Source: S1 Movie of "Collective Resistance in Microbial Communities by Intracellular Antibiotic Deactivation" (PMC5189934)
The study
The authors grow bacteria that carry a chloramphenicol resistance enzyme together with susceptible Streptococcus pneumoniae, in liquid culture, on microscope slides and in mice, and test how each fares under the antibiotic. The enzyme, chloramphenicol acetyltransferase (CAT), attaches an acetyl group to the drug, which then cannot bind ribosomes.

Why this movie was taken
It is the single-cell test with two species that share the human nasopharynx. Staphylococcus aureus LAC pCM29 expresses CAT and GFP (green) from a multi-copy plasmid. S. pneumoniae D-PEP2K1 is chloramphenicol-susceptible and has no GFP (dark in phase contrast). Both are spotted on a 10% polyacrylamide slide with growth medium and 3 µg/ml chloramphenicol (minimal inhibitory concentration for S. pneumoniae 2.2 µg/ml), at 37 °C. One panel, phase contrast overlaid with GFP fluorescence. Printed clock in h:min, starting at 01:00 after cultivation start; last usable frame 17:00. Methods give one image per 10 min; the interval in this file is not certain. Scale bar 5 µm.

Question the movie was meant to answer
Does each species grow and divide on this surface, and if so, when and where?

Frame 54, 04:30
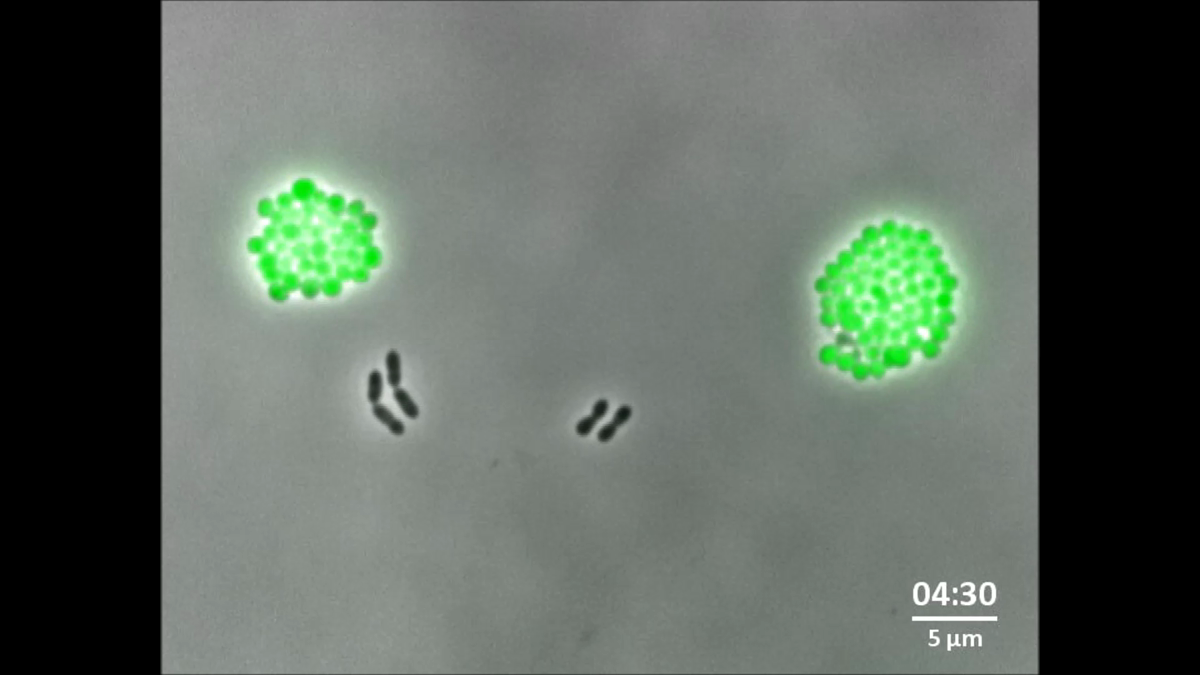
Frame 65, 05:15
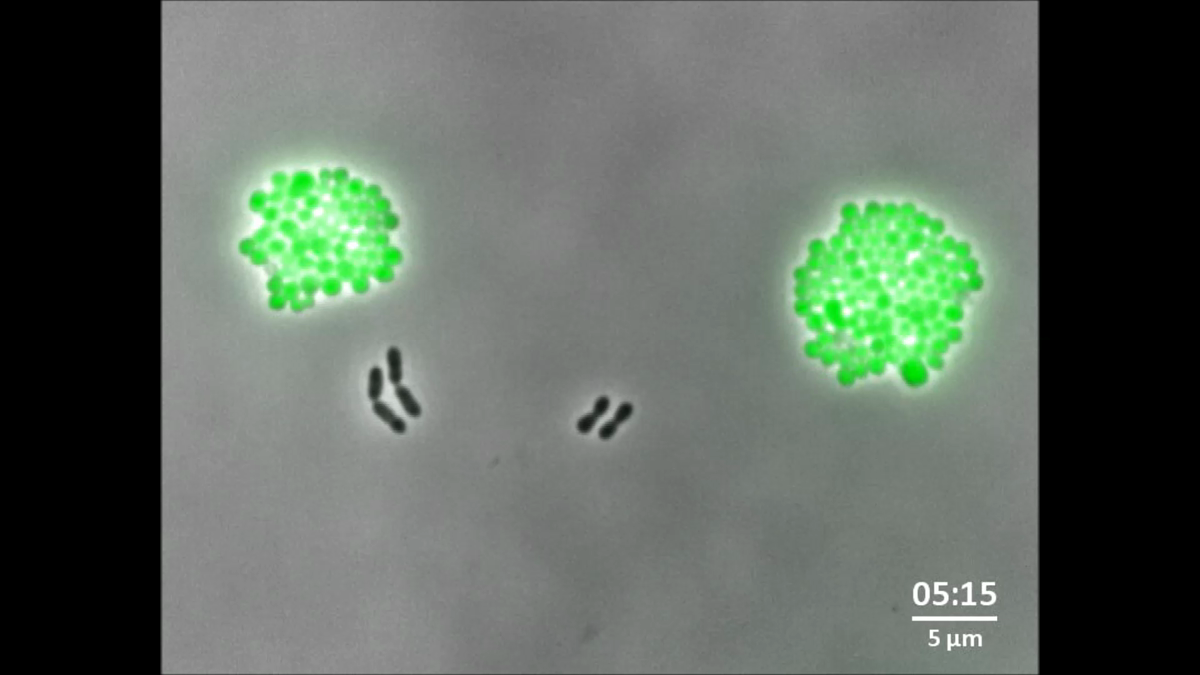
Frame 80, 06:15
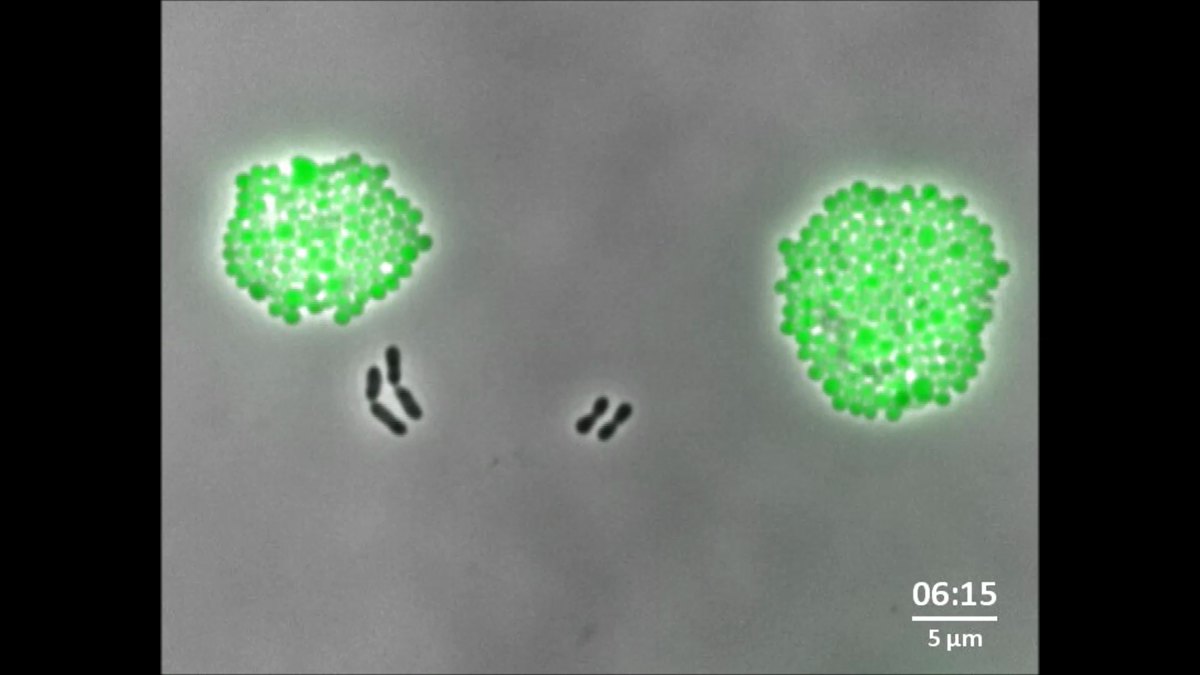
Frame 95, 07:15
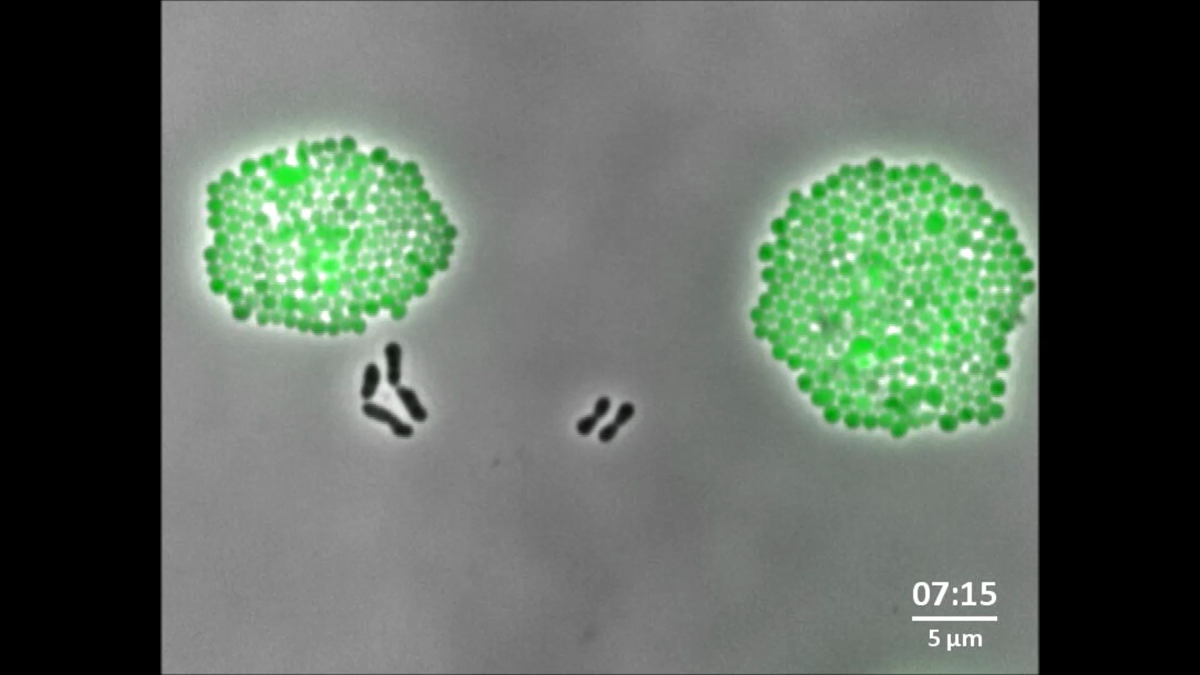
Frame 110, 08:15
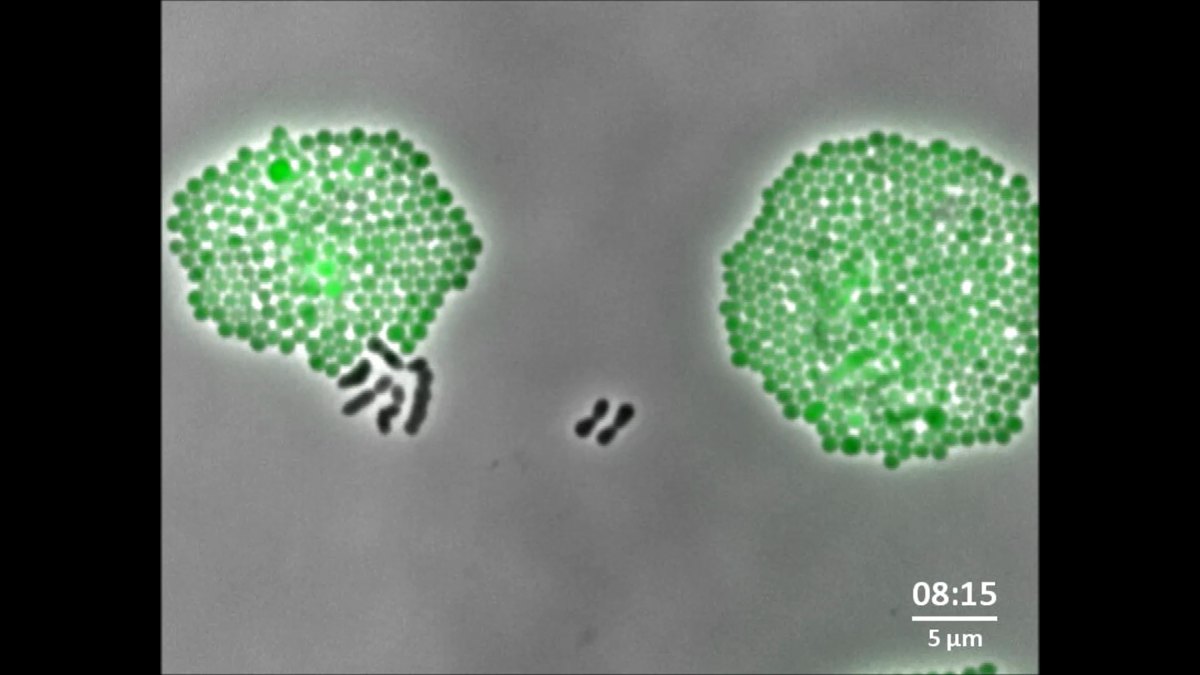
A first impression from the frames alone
The cell farthest from S. aureus leads recovery, not the nearest. Seen: within the near group the lowest cell shows the clearest enlargement by 06:15, lengthens from roughly 2.5 to 3.2 µm by 07:15 and separates by 08:00, while the cell nearest the colony changes less. Established: a small molecule crosses a few micrometres very quickly, so drug differences within this group should be small. Inference: once drug falls near a threshold, the cell's own state (ribosome number, cell-cycle stage, bound drug) may decide who restarts first. This could also explain part of the near-far contrast, which would then be less a map of drug concentration than it looks.

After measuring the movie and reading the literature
Farthest of four pneumococci regrew first
In one group of four drug-stalled pneumococci beside a drug-destroying staphylococcus colony, the cell farthest from the colony grew and divided first, and two cells elsewhere grew only slowly and were not seen to divide before partly bursting among dividing neighbours; the cause was not tested.

What is not tested comes first: the movie has no measure of drug, ribosomes or cell cycle, and the order comes from one group of four cells. The cause of the order is therefore open.

The order itself is real. When a neighbour destroys chloramphenicol, one might expect the closest susceptible cell to wake first. Here the farthest of four did. From 05:15 to 07:15 the bottom cell gained 44% in area, the right 30%, the top (nearest) 29% and the left 22%; the bottom cell leads at all five segmentation thresholds tried. It separated about 07:45-08:00, the right about 08:30, the left about 09:00, while no clear separation of the top cell was seen by 10:00. Two corrections: the bottom cell already grew faster in 03:30-05:00, and the least growth was in the left cell, its own chain partner, not in the nearest.

Does the cell's own condition decide? The order opposes a gradient from the colony, but chance gives it one time in four, and it also matches the small differences in starting size (4 of 4 ranks). A second group helps, with limits. At 10:00 the two far cells lay 5.6-6.5 µm from S. aureus, similar to the leader when it accelerated, and dividing pneumococci reached and surrounded them. Neither was seen to divide up to about 11:15. They were not inert: in 07:30-09:15 they grew 0.04 and 0.08 per h, while 7 of 7 drug-only groups did not grow. Later each lost its larger half, at about 11:30-11:45 and by 15:00; the smaller halves' fate is not fully known. So growth without visible division, amid dividing kin, is shown for two cells. Their longer exposure may explain it as well as any earlier difference, and late drug relief may explain their slow growth. The near-far contrast thus need not be a pure drug map, but drug remains a good part of it.

The main rival is a cost of being close to S. aureus: in both touching pairs the farther cell leads, and the two closest cells widen. The early lead argues against contact as the whole reason.

The paper says only that a fraction grew out; Fig 3 shows this field without marking order, and S3 Fig and S1 Text do not address it. The same laboratory had reported unequal lags in pneumococci after bacteriostatic drugs, with all observed cells eventually growing. This is a new case of that known kind. Many groups, matched for distance and exposure, are needed.

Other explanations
1. Closeness to S. aureus is costly (contact, confinement, nutrients, secreted factors): about 20%. For: the farther member leads in 2 of 2 pairs; T and L widen, darken and are touched at 07:30-08:00. Against: B leads in 03:30-05:00, before contact; T kept pace with R until 07:15. The far pair does not decide this, since distance there is mixed with drug exposure.
2. Chance, or a cell-cycle or size offset present at the start: about 16%. For: 1-in-4 odds; order matches starting area in 4 of 4 cells. Against: B's growth rate, not only its size, is higher.
3. Drug gradient alone: about 3% for the order inside the group (wrong direction). It remains a good account of near versus far: fold area at 05:00 is 1.72 near, 1.46 far, 1.21-1.52 in S2, and the far pair's growth rises later. Fast diffusion does not exclude a steady gradient around a sink, so the reader's premise is too strong.
4. Segmentation or halo artefact: about 3%. B leads at 5 of 5 thresholds and its division is visible.

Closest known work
Nearest, opened by passage: PMC4632196, Sorg and Veening 2015, same laboratory and species. After bacteriostatic drug, individual pneumococci 'displayed lag heterogeneities', longer exposure gave longer lags, and all observed cells eventually grew out. Same: unequal restart. Left as new: the order relative to a protecting neighbour (1 group), and 2 of 2 cells not seen to divide among dividing kin, after longer exposure than the 1-4 h used there.
PMC4822139 (opened by passage): E. coli leaving stationary phase, last to shut down recovers first. Resembles B; differs in organism and stress.
PMC10953537 (opened by passage): chloramphenicol growth states in CAT-bearing E. coli, some slow cells lyse; no cross-protection.
Not opened, abstracts only: PMC8858994 (delayed or absent E. coli regrowth), PMC5296603 (ribosome number and bacteriostatic drugs), PMC4817691 (dormancy and beta-lactamase exploitation).

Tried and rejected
- 'The far cells never restarted' (my earlier wording) is withdrawn: they grew slowly, above S2.
- 'One lysed, the other sat unchanged' is also narrowed. In frames 160-164 (11:30-11:45) the larger half of the right cell fades to debris and its smaller half separates; in frame 212 (15:00) the larger half of the left cell is gone and the smaller half remains. The right cell's smaller half could not be followed, and the left cell's was seen only to 16:00, so later division of the halves is not excluded. Other wide cells in the field also disappear, for example one by frame 216, so this is not special to the far pair.
- The field is nearly static late in the movie, so non-division then is uninformative.
- A different start for the far pair: fold area at 02:00 near 1.26, far 1.20, S2 1.15-1.25; too close to claim.
- T area after 07:15 (cut by the GFP mask) and R at 08:00 discarded. Automatic tracking of the far-left cell jumped; replaced by eye.
- First crop missed the cells.

